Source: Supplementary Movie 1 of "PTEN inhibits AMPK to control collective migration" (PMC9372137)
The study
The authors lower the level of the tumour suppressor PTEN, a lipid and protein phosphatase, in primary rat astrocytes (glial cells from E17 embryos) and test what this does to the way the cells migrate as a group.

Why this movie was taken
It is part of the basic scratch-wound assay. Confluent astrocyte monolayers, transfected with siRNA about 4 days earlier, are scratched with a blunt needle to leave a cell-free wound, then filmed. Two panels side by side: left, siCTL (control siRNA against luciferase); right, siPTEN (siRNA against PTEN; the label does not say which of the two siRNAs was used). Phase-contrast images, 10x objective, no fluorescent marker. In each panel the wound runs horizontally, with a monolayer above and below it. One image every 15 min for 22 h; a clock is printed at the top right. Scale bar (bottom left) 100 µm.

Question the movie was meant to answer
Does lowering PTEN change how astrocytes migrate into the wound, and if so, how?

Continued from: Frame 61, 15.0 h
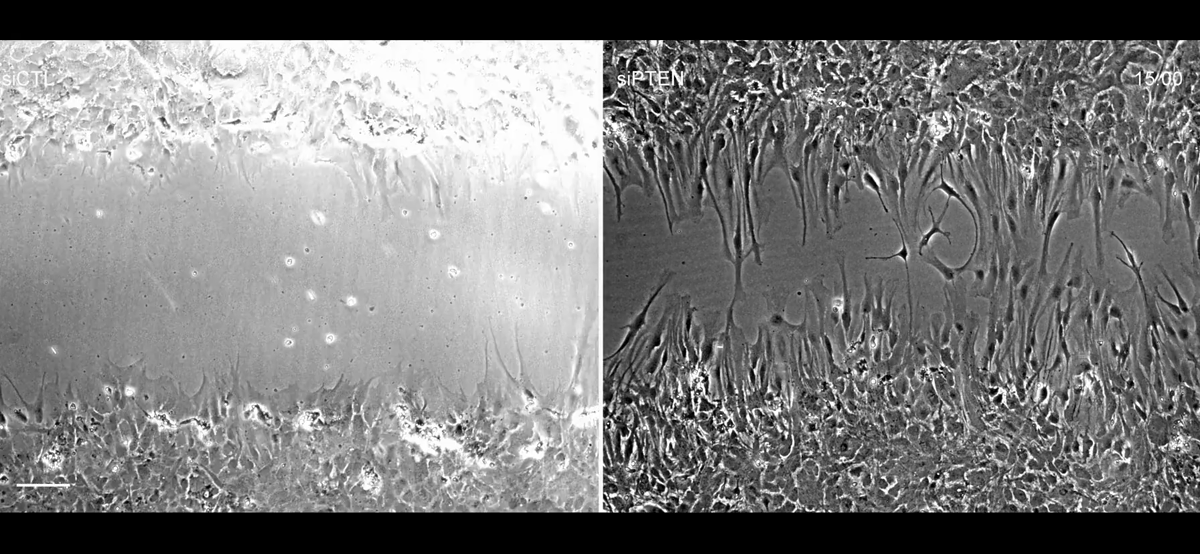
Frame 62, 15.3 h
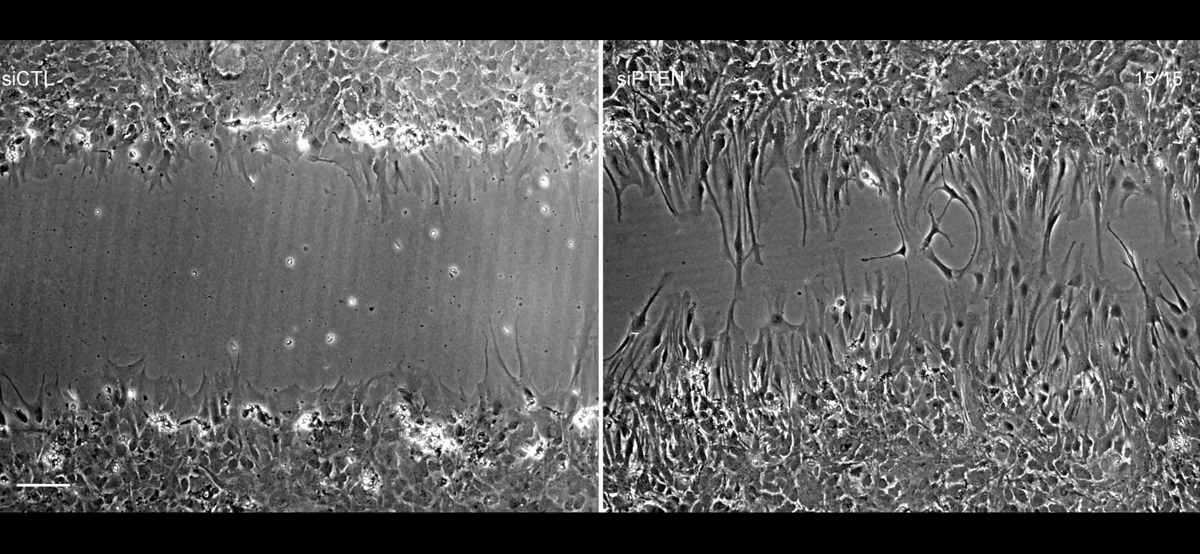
Another siPTEN cell divides in these 15 minutes. At the upper margin a cell that had condensed to a dark, tapered shape at 15 h now shows two refractile lobes aligned toward the gap, as expected in cytokinesis. Otherwise neither sheet advances measurably. The control edge cells are not inert: with the overexposure gone, several at the upper margin show fan-shaped lamellae that split into two to four short, tapered processes. They are therefore attached and can protrude, but they convert little of this into body movement. The longest readable process there ends in the same place as at 15 h, so these fans were already present and are not new growth. A balance between protrusion and retraction, or restraint by neighbours and the heaps behind, could hold the cells there. The round bodies in the gap still do not spread.

In the siPTEN gap, the two branched cells remain separate and keep their shapes, and the thin link between the sheets persists. Separation has thus lasted one more frame, in keeping with repolarisation after contact, but the interval is too short to show a new direction of travel.

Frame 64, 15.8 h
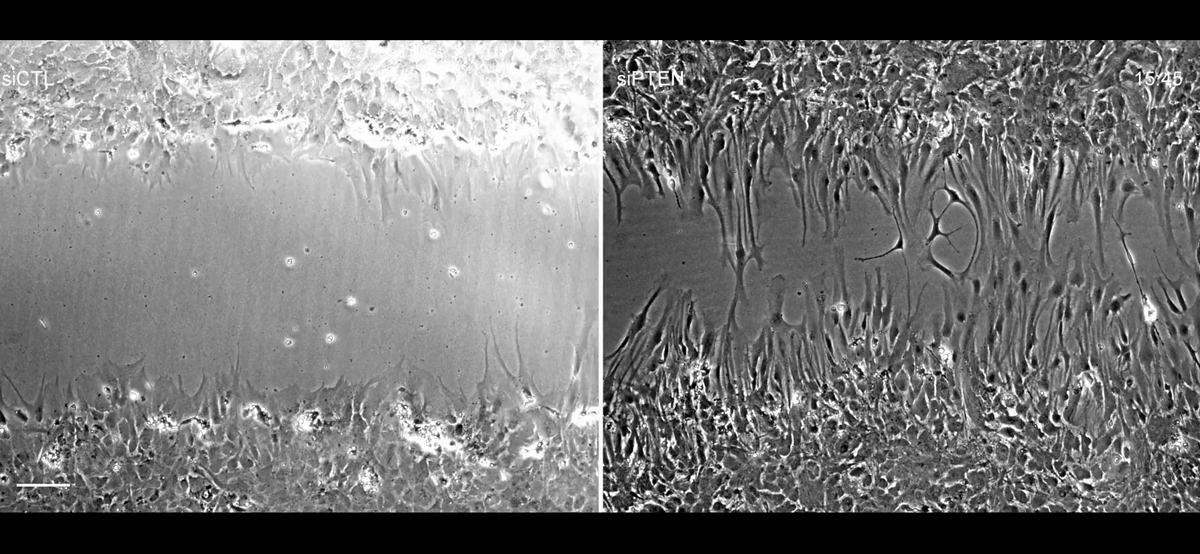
A siPTEN cell at the lower end of a long bridging leader rounds up and begins to split. At 15.3 h the leader is dark and elongated, with a trailing stalk reaching the lower sheet. At 15.5 h a refractile body with a dark centre sits at the base of that stalk, and by 15.8 h it is irregular and elongated, as in early cytokinesis. The leader's own dark body stays out in the gap, so the rounding cell is probably a separate one that had overlapped its rear. As this cell contracts, the stalk thins to a fine process, presumably because a partner it adhered to is withdrawing. A dark cell nearby also condenses at 15.8 h and may be entering mitosis.

At the upper margin, the two lobes seen at 15.3 h are separate flat cells by 15.5 h, completing that division.

The two branched cells stay apart, and the one with the sideways process may lengthen it by about 10 µm, which is close to measurement error. Control processes hold their length; the washed-out upper sheet is overexposure.

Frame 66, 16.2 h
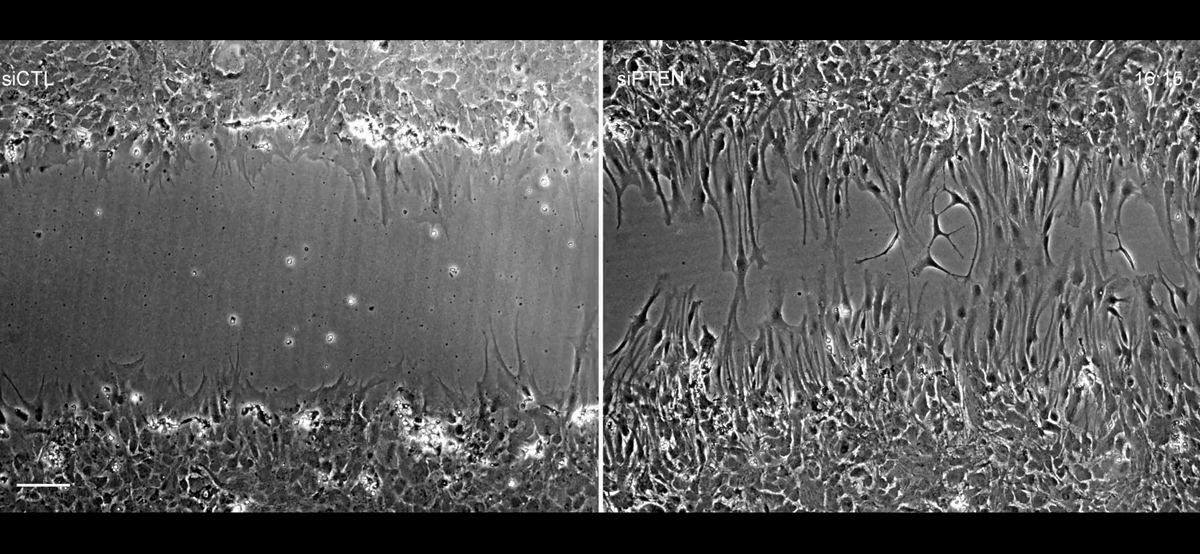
Two siPTEN divisions finish near the lower sheet, and the leader attached there lets go. At 16 h the refractile body has become two dark bodies fringed with fine fibres, probably retraction fibres, and by 16.2 h both are flattening onto the substrate: they are respreading daughters. Beside them, the dark cell that had condensed becomes a spiky, rounded body at 16 h and two dark cells at 16.2 h.

The leader's trailing process shortens by roughly 60 µm over these two frames and now ends free, leaving a short, dark, branched cell in the open gap. Its loss of contact coincides with the division at its rear. Mitotic cells dismantle their focal adhesions [PMC9106588], so the neighbour's anchorage may have weakened, but contraction of the leader itself could also have pulled the rear free. A very thin tether could remain unseen.

The repolarised siPTEN cell holds its sideways process without measurable gain, and the curved leader stays in place. Neither sheet advances measurably. The control fans end where they did before and show only because exposure has recovered.

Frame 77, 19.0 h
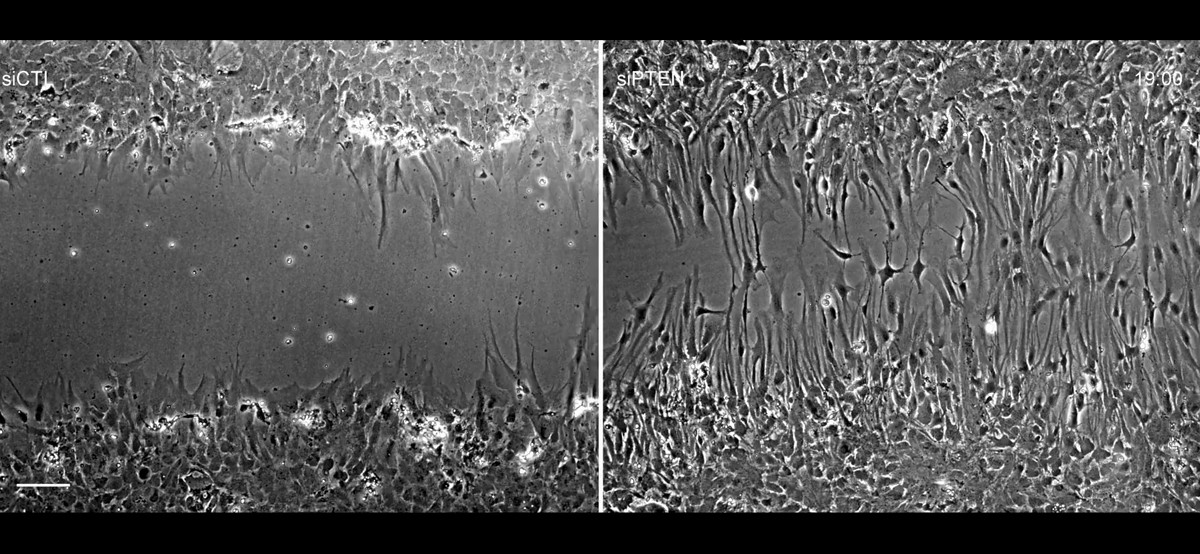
The siPTEN sheets are now merging along the far half of the wound. Their leaders slide between one another into a meshwork of parallel cells, with dark bodies along the former midline. The near end stays partly open, where some lower cells turn or branch sideways. Divisions continue inside the merging sheets: at least three upper siPTEN cells round up and split into two between about 17.8 and 19 h. Proliferation may therefore help fill the wound, although the sheets had already met by migration.

The cells around the curved leader's arc keep rearranging. Two cells that touched inside the arc separate by about 17.2 h, one elongated and one star-shaped. The star-shaped cell then reaches toward the cell with the sideways process, forming a short chain that changes by 18.5 h into several branched cells, some still close or touching. Repeated contact and rearrangement fits motile cells with short-lived adhesions, though junctions cannot be seen.

Control cells still protrude: one upper process gains about 45 µm. In its neighbour a granule-rich region, probably the cell body, moves almost 20 µm into the gap. Control cells can thus advance their bodies, but slowly; the needle heaps may contribute.

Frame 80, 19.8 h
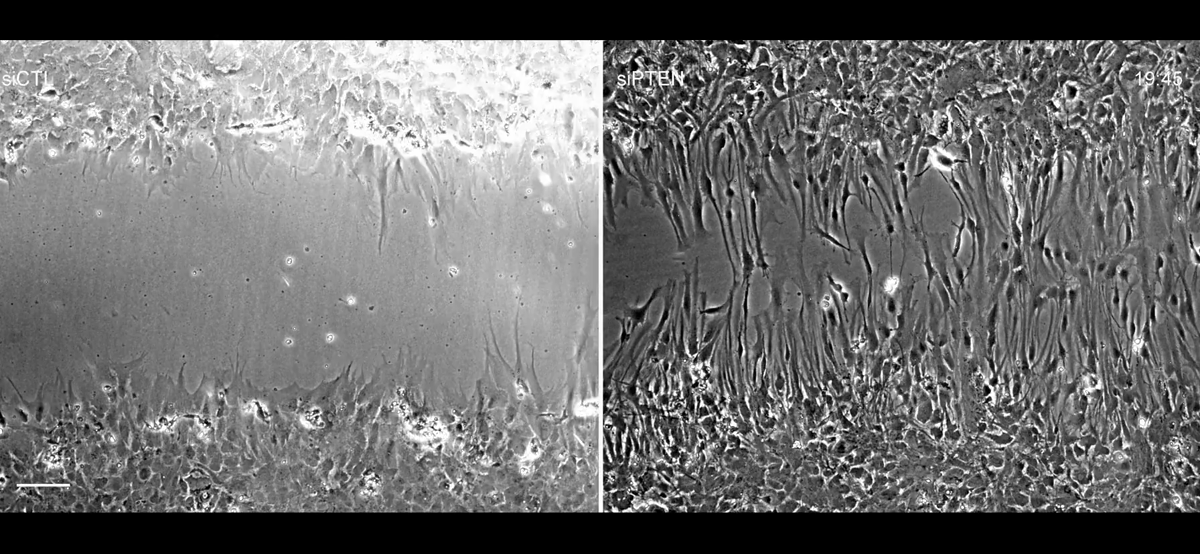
The siPTEN wound is being rearranged rather than invaded by new fronts, and two cells at its centre enter division. Cells already interleaved at the midline keep their parallel paths, and the near end stays partly open with little net gain. There the sideways lower cell keeps its orientation, so local turning can last well beyond a brief contact.

In the central gap, a star-shaped cell present at 19.2 h withdraws its arms and is a refractile sphere at 19.5 h; at 19.8 h the sphere is lobed, with a fine thread still running up to a former contact. A cell just beside it rounds into a teardrop at 19.5 h and is two joined dark bodies at 19.8 h, a clear division. That sequence makes mitosis the best reading of the first cell too. Both had been making contacts with several neighbours, so migrating and bridging do not prevent these cells from dividing.

Control cells continue slow protrusion. Two long upper processes gain roughly 10 µm, and one narrows toward a single tip as its side branch becomes less evident. Their bodies hardly move in this short interval.

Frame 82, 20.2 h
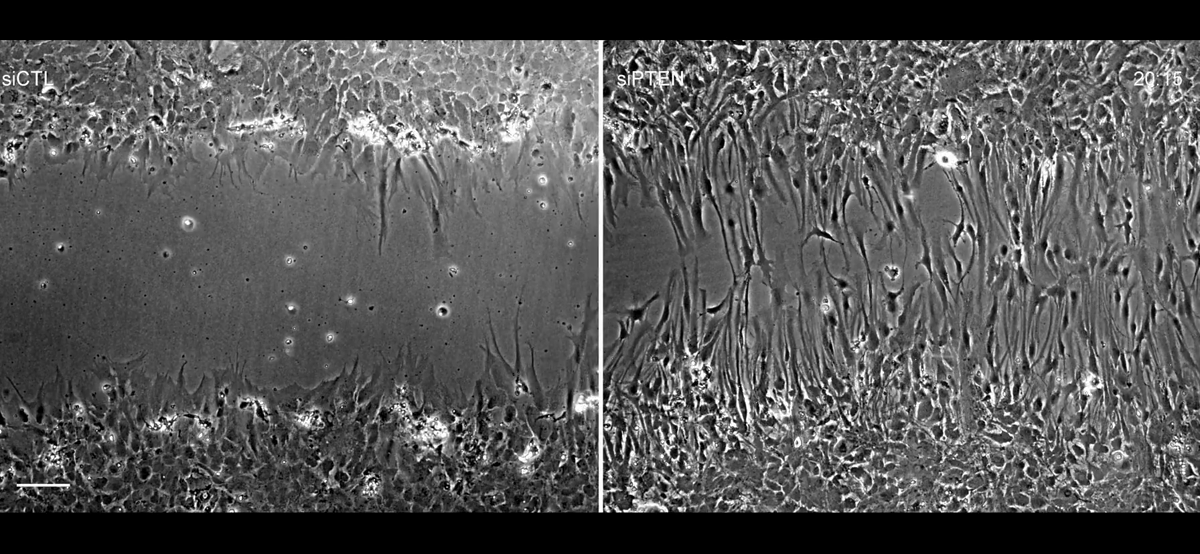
The central siPTEN division completes while another begins. The lobed sphere in the gap is two bodies, one above the other, by 20 h. At 20.2 h the lower one is flattening and extending arms, while the upper is still rounded and blebbing, so the daughters respread at different speeds. The neighbouring pair has already moved apart as two dark cells. At the upper margin, a bright body that had drawn in its edges by 19.8 h is a compact sphere with a dark centre at 20 h and is still there at 20.2 h, with fine processes at its sides. Mitotic rounding, driven by cortical actomyosin tension, is likely; loss of adhesion remains possible until daughters appear.

Nearby, a straight, oblique siPTEN cell becomes arched and branched, and a cell inside the arc also turns branched. These cells still switch between one and several protrusion axes, while the interleaved cells keep their paths.

One long control process replaces its narrow tip with a broad, faint lamella ending some 15 to 20 µm short of its earlier reach, while its neighbour holds its length. Control protrusion is thus being remodelled rather than steadily extended.

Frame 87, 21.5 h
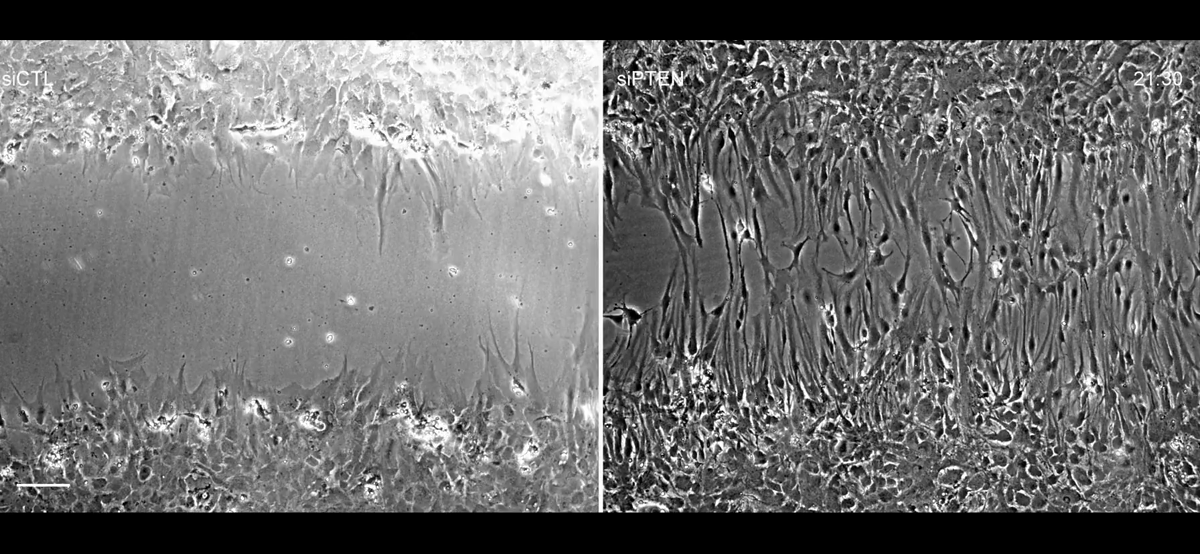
The siPTEN cells keep dividing and rearranging within a largely bridged wound, with no renewed wave of closure. The sphere at the upper margin elongates into two lobes at 20.5 h and is a pair of dark, flattening bodies at 20.8 h, confirming division. Three more cells, in the central meshwork and toward the near end, round up and split between 20.8 and 21.5 h. The blebbing daughter in the central gap respreads into an elongated dark cell by about 21 h. Each division follows the same course: contraction, about half an hour as a sphere, then two daughters that take up the alignment of their neighbours.

The arched, branched cell straightens into an oblique spindle by about 20.8 h, then becomes compact and forked by 21.5 h, having shifted sideways by perhaps 30 µm. A lower cell at the near end shortens into a dark, multipolar shape beside free substrate, which could be switching of protrusion axes or contraction before mitosis. The interleaved cells stay aligned.

One control process remodels its broad tip without lasting gain and its neighbour holds its length; the final tip is hard to read in the overexposed frame. The control wound remains wide open.

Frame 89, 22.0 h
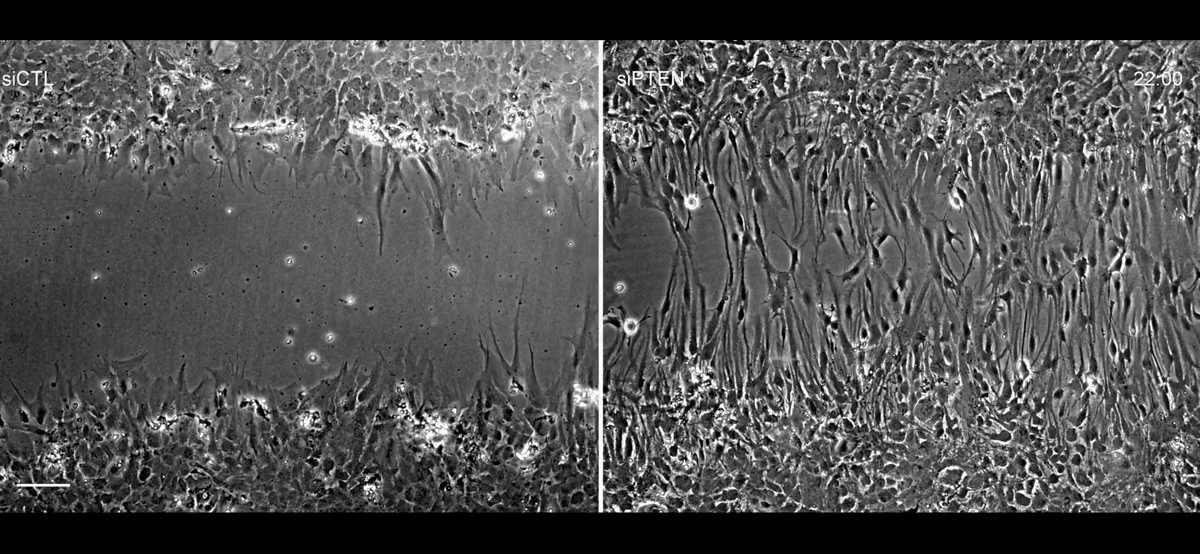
The movie ends with siPTEN cells still remodelling and dividing within a largely bridged wound. The forked cell in the central gap keeps one body but redirects its arms, and the interleaved cells stay aligned. At the near end, the dark multipolar cell contracts by 21.8 h and is a refractile sphere at 22 h, with fine processes around it. Mitotic rounding is the likeliest reading, though its outcome is not filmed. Toward the upper sheet, the last rounded cell has given two dark daughters by 21.8 h, and a neighbour that had condensed is a sphere at 22 h.

With exposure recovered, both long control processes end where they did at 21.5 h, one in a faint, forked lamella. The lower control heaps have been carried about 25 to 30 µm forward since scratching, and roughly 350 µm stays open between the lamellae.

Overall, siPTEN cells moved their bodies faster, in elongated files with fewer visible side contacts, yet largely kept their direction. They also divided repeatedly, mostly after the fronts had met. That fits stronger motility, weaker lateral cohesion or both, with proliferation adding cells later; the movie cannot separate PI3K signalling from PTEN's protein targets, and the needle heaps may exaggerate the difference.

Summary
Scratching gives astrocytes free substrate. In earlier work, laminin, β1 integrin and Cdc42 signalling then polarise edge cells [PMC5869003], while N-cadherin couples neighbours; PTEN limits PI3K signalling by removing PIP3's 3-phosphate. Both sheets begin with gaps of about 500 µm. Over the first hour, siPTEN edge cells spread thin lamellae, with less obvious extension in controls. From about 2 to 4 h, siPTEN cells elongate into the gap, and by 6.8 h their bodies follow, with slits opening between leaders. Tips advance at about 20 µm/h by 9.5 h, and opposing leaders begin to meet at 11.5 to 12 h. Some stall, branch and repolarise at 13 to 15 h. siPTEN cells also divide: the first clear cases are at 5 to 6 h and most come after 12 h. By 19 h they interleave across much of the wound, and by 22 h it is largely bridged, with the near end still open. Control cells extend and remodel processes throughout, but their lower heaps advance only about 25 to 30 µm, leaving roughly 350 µm open.

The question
Partly answered. In these fields, siPTEN cells move farther and faster, their bodies follow their protrusions, and they advance as elongated files with fewer visible side contacts while largely keeping direction. The 9.5 h frame shows this best; 19 and 22 h show bridging against a wide-open control wound. A companion movie from the same study shows the same contrast at 21 h in other fields, where the control wound stays open even along edges without obvious heaps. At least 15 siPTEN cells divide in view, against one possible control division, but heaps and overexposure could hide control divisions. Few divisions precede the first contacts, so they cannot explain the early advance; they may help fill the wound later. The movie does not establish how PTEN acts: stronger motility and weaker cohesion both fit, and junctions and signalling are invisible. Few fields, no visible knockdown or rescue, and one unspecified siRNA limit attribution to PTEN.

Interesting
First, siPTEN cells divide while crossing the wound: they contract, round for one to three frames and give two daughters, one of which pushes its tip 60 to 70 µm within about 90 minutes (13.5 to 15 h). Confidence is high for division, low for a PTEN effect on its rate. A nuclear marker, EdU labelling and a division block in both conditions would test how much closure needs proliferation.

Second, colliding siPTEN cells stall and reshape (13 h), separate (15 h), then interleave (19 h). This may be contact inhibition of locomotion followed by short-lived adhesion. Confidence is moderate, because lagging bodies could also hold the tips. Imaging labelled N-cadherin and a Rac biosensor during collisions would test it.

Third, control cells protrude with little body advance: one upper process gains about 45 µm by 19 h, while the probable body of its neighbour moves not quite 20 µm. Neighbours, weak traction or the heaps may restrain them. I am confident of the pattern, not the cause. Heap-free barrier-removal wounds, traction microscopy and laser cuts behind the edge could separate these.

